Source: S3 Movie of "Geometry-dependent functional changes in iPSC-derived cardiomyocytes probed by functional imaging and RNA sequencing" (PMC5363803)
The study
The authors grow human iPSC-derived cardiomyocytes (commercial iCell cardiomyocytes) on fibronectin islands of set sizes and shapes, printed on a soft polyacrylamide gel to which cells do not stick, and test whether island geometry affects the cells' electrical activity, calcium dynamics and gene expression.

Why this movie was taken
It belongs to recordings of contractile motion made at different days after plating, for islands of different sizes in the same dish. It is a transmitted light movie, a single grey panel with no fluorescent marker; contraction can be seen only as movement of the cells. The layout has arrays of square islands of several sizes; the study used edges of 50, 100, 250, 500 and 1000 µm. The full field of this microscope is given as about 6 x 6 mm, but the scale of this movie is not stated. The day after plating, frame interval and duration are not stated, and no clock or scale bar is visible in the first and last frames. Many frames in the file are repeats (about 67 distinct of 400).

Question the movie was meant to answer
Is there spontaneous contractile motion in the islands, and how does it compare between islands of different sizes?

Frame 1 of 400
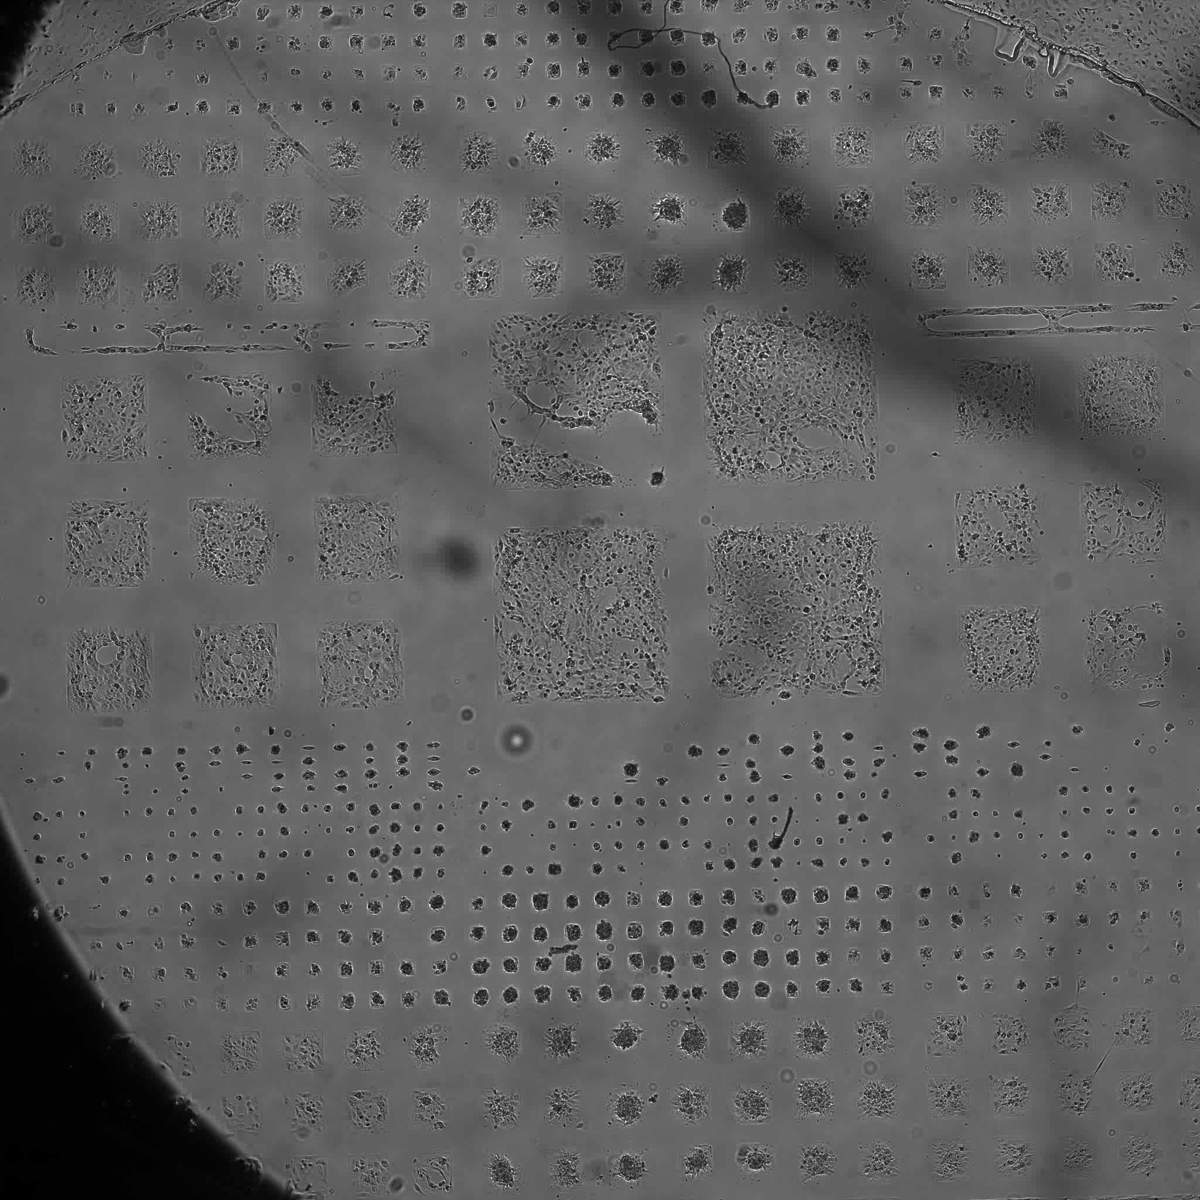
The cardiomyocytes sit on fibronectin islands, mostly square with some narrow bars among the smallest, printed on a soft polyacrylamide gel. They attach through integrins to the fibronectin and are excluded from the bare gel, so each island is a separate tissue with its own cell number and boundary. In such cells, spontaneous depolarisation opens L-type calcium channels, calcium released from the sarcoplasmic reticulum activates the sarcomeres, and gap junctions carry the impulse to neighbours. A well-coupled island should therefore twitch as a unit, while separate islands keep their own rhythm unless something links them. The experiment asks whether island size changes this beating, and the soft gel should let the cells shorten visibly.

Confinement is good here: the gaps are mostly empty, and cells spread freely only beyond what is probably the gel's edge. The relative sizes fit the 50 to 1000 µm series. The largest islands carry spread, nearly continuous sheets with rounded holes. One has a wide gap bordered by a thick, compacted cord, probably where tension pulled the sheet off its fibronectin. Many of the smallest islands hold compact clumps, and mid-sized ones range from sparse to heaped, densest toward mid-dish, suggesting uneven seeding. Cell density may therefore confound size. A single frame cannot show which islands beat.

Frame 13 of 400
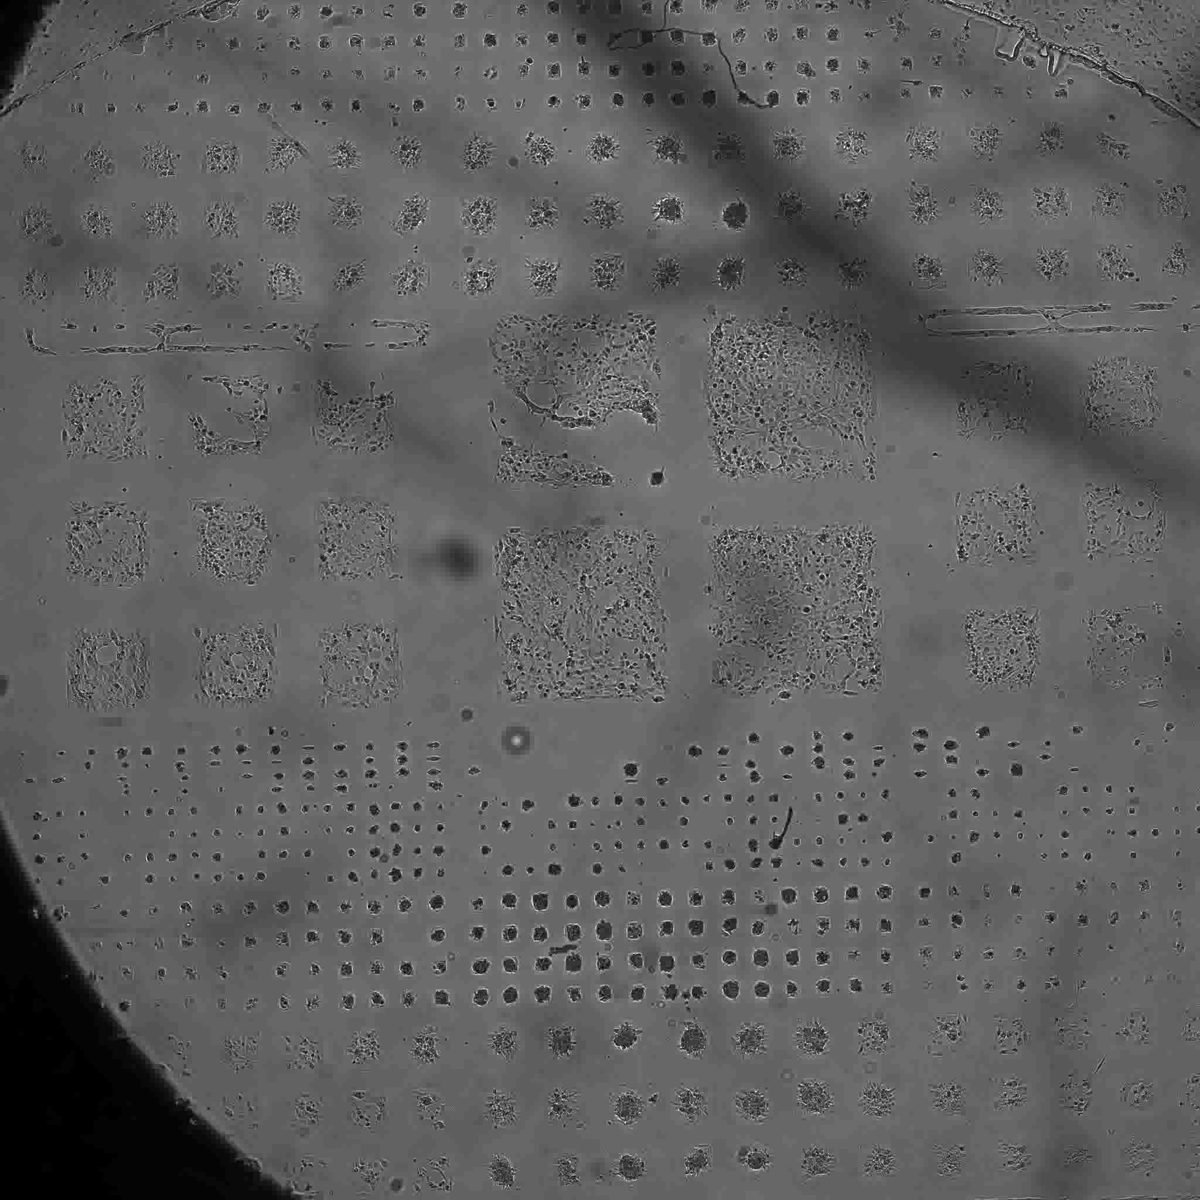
The islands are already beating, and several relax during this interval. One of the intact 1000 µm sheets and one 500 µm sheet start out drawn in, and their cells slide back outward around frames 9 to 12. The fringed heaps, probably the 250 µm islands, do the same at their own times: about 15 of 78 measured are contracted in frame 1, and as some relax others begin to shorten. Relaxation of this kind normally follows calcium being pumped back into the sarcoplasmic reticulum, so cross-bridges release and the stretched gel and adhesions recoil.

The movement is easy to miss, because cells shift by only a few micrometres while the islands' outer frames of fibronectin stay put. A sharp loss of fine detail at frame 13 affects the bare gel as well, so it is image compression and not a beat. Neighbouring islands are in different phases, which suggests that each has its own pacemaker. The other large sheets, including the torn one, are at rest here, so sizes cannot yet be compared.

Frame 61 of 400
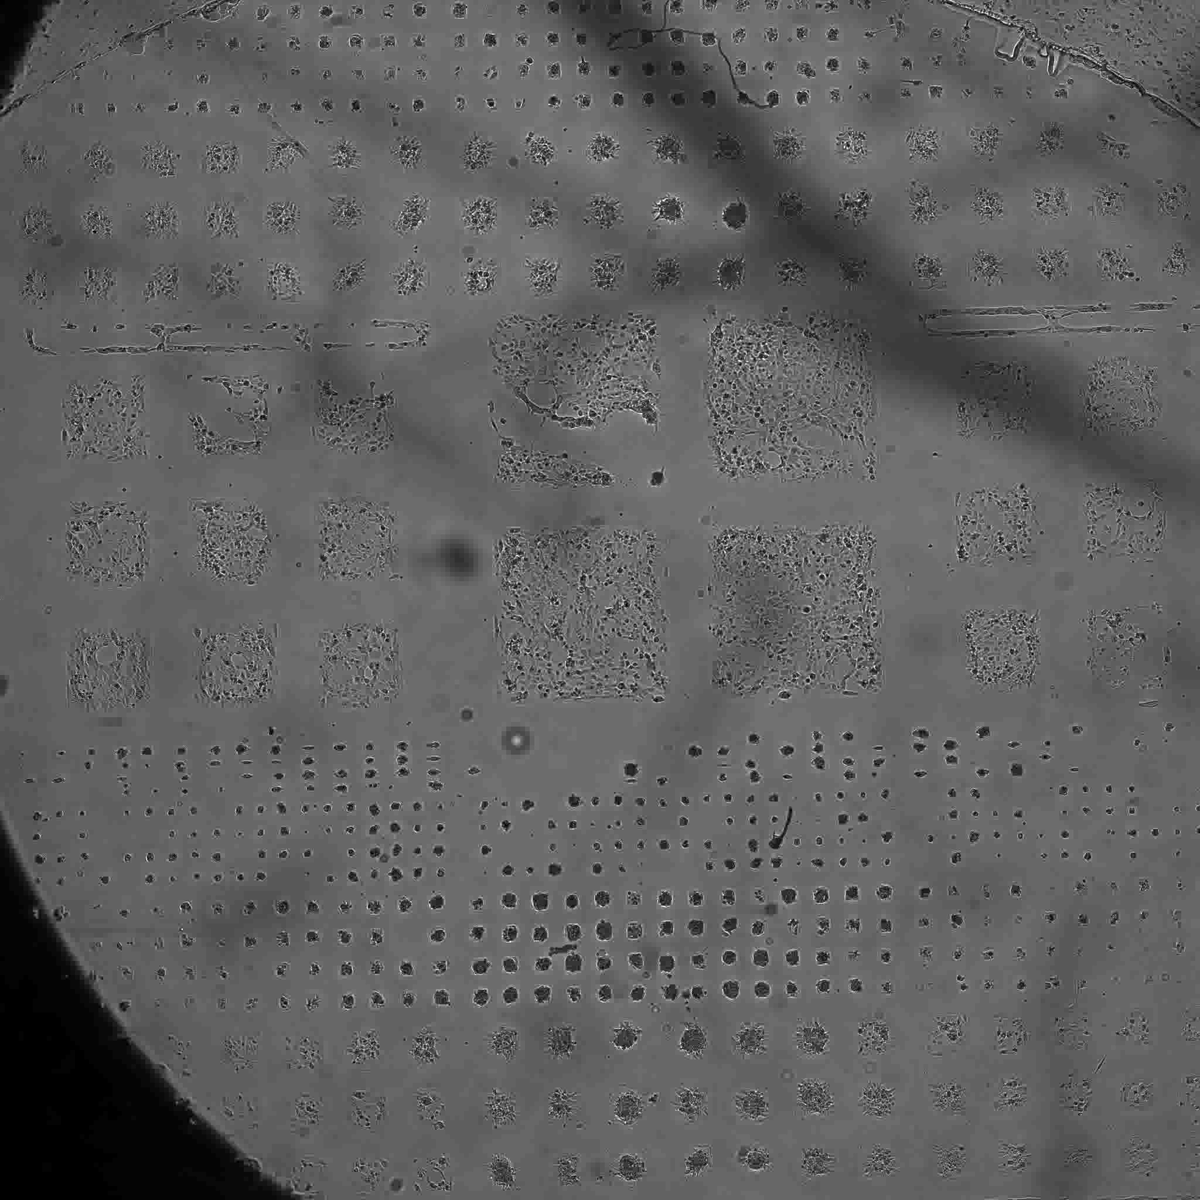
The 250 µm heaps beat repeatedly and independently over this interval: about 64 of the 78 measured begin at least one contraction. In a beat the cells and their ragged fringe are drawn toward the island's centre within a few frames, stay shortened for roughly 10, and then slide back. That inward pull followed by full recoil is what sarcomere shortening against an elastic gel should produce. Most 500 µm sheets contract once, each at its own time.

None of the four 1000 µm sheets contracts here, and the torn sheet's cord stays still, so the larger tissues are between beats. Each heap of cells is thus cycling faster than these sheets, although one interval cannot give a rate.

Scale limits what can be seen. If the largest islands are the 1000 µm ones, the heaps' fringe moves only about 3 to 4 µm, so the same fractional shortening on the smallest clumps would be hard to resolve.

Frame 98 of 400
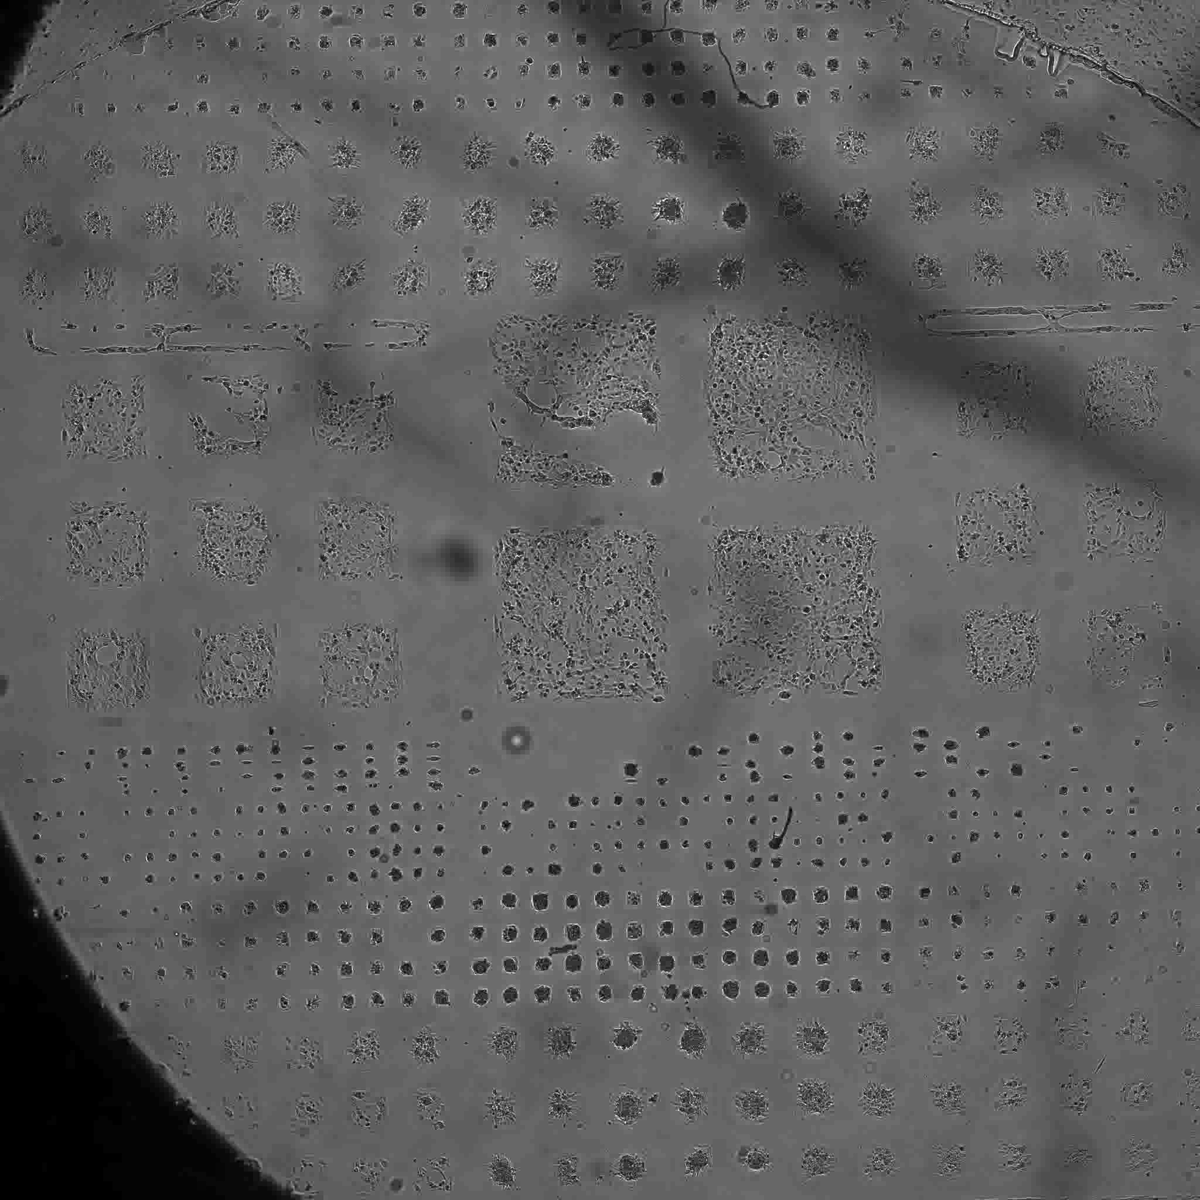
All four 1000 µm sheets contract in this interval, one after another: the torn sheet near frame 63, then the others near 71, 89 and 95. Within each sheet most regions start to move within two or three frames of one another, so excitation spreads across a millimetre of tissue almost at once on this timescale, most likely through gap junctions. The different start times show that the sheets do not share a pacemaker.

In the torn sheet, the compacted cord and the lower rim of the rounded hole are pulled back toward the intact sheet and the hole narrows slightly. The strip of cells across the gap draws away from it at the same moment, so sheet and strip are probably still joined by cells along the margin.

Many heaps and several 500 µm sheets also beat, mostly at other times. In frame 98 two 1000 µm sheets are still held contracted while most heaps are relaxed, which is the pattern expected from unsynchronised tissues.

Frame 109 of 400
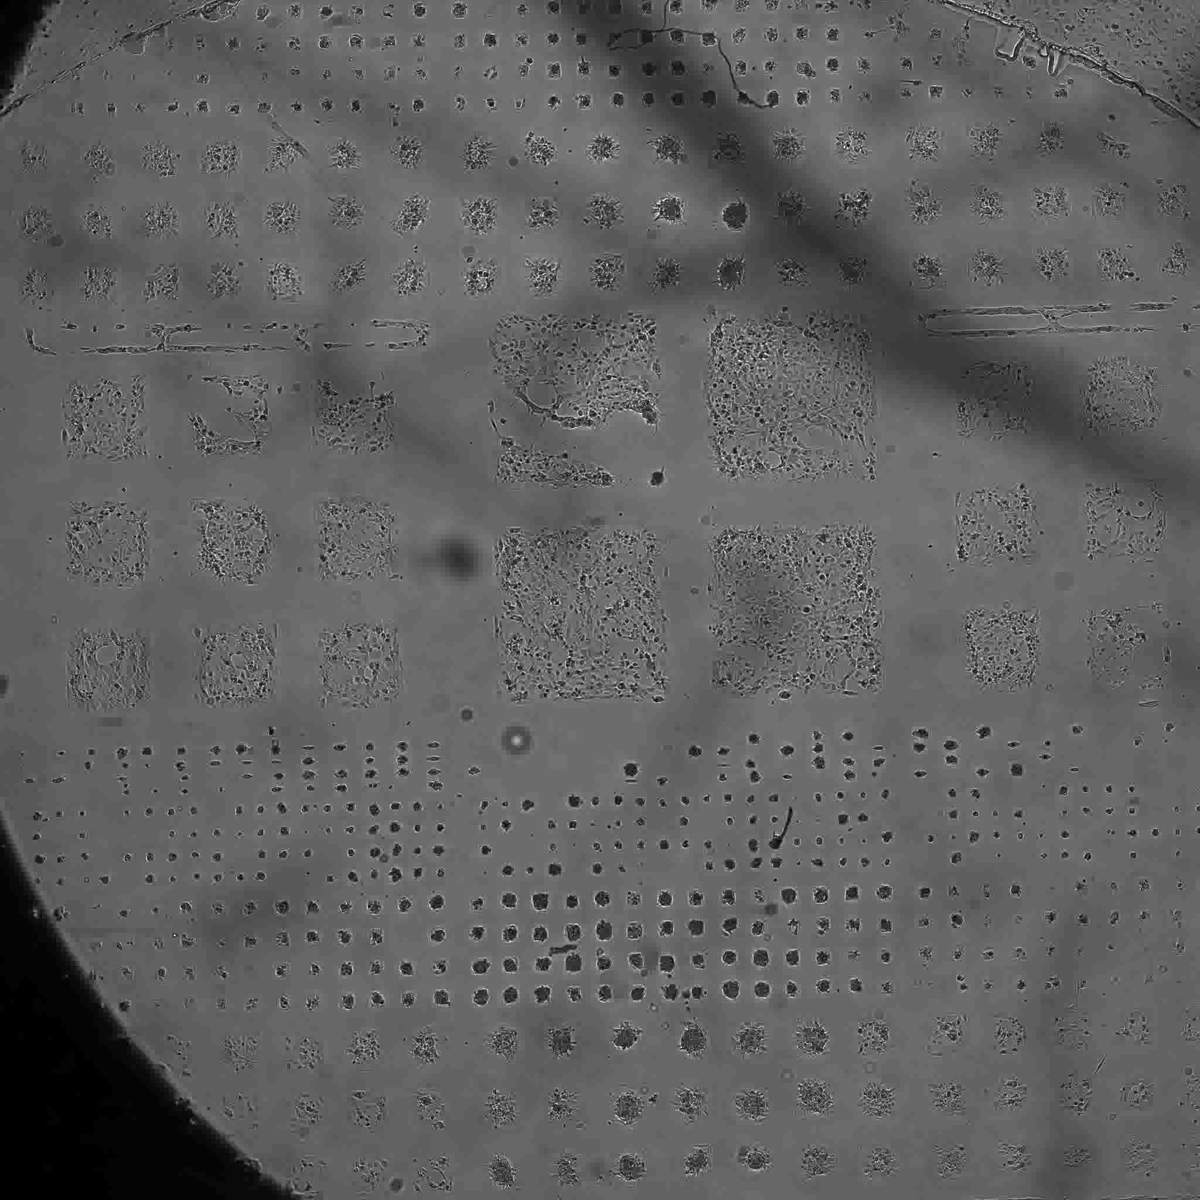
The 1000 µm sheets that had just contracted are relaxing. One slides back outward from about frame 101 and is near its resting position by frame 109, while its neighbour has begun to release but is not yet fully recovered. Each stays shortened for about 12 frames, close to what the 250 µm heaps show, so contraction lasts a similar time on both sizes and any difference in beat rate must lie mainly in the pause between beats.

A 500 µm sheet starts its own contraction near frame 104, and about 18 of the 78 measured heaps begin one too, while others finish. The sheet's cells move by a few micrometres at most, and adhesion around the edge keeps the outline square, so a beat shows better as cells sliding inside the tissue than as a moving margin.

The interval is too short to rank rates, but beating on at least three island sizes is clear.

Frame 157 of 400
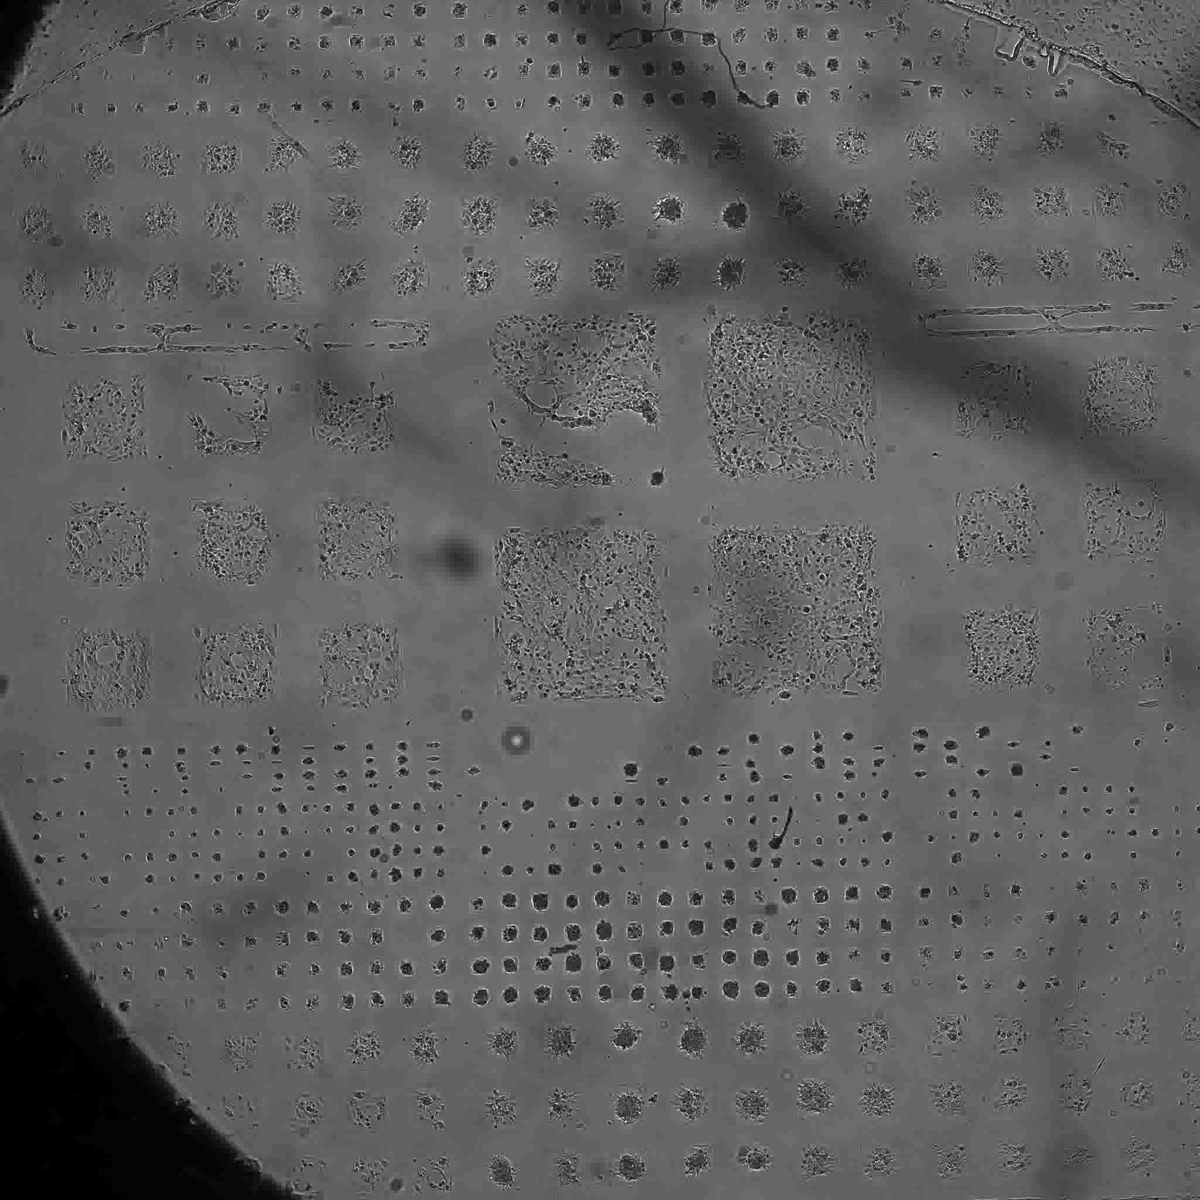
Nearly every 250 µm heap contracts in this interval: 66 of the 78 measured start a beat, many more than once. The dense centre and the ragged fringe move together, with the fringe cells drawn inward over the fibronectin by about 3 µm before they slide back. A heap can shorten this freely because only its basal and fringe cells are tethered, while the cells above pull mainly on each other.

Most 500 µm sheets contract once, at separate times. In one of them, tissue has been lost from the middle, and the arms that remain shift together near frame 114, so the impulse can travel along narrow bridges of cells. Of the 1000 µm sheets only the torn one starts a beat, near frame 144, and its cord and the strip across the gap again move together. It is still contracted in frame 157, as is one 500 µm sheet.

Several heaps beat in the time a large sheet takes for one cycle, so the smaller islands appear faster.

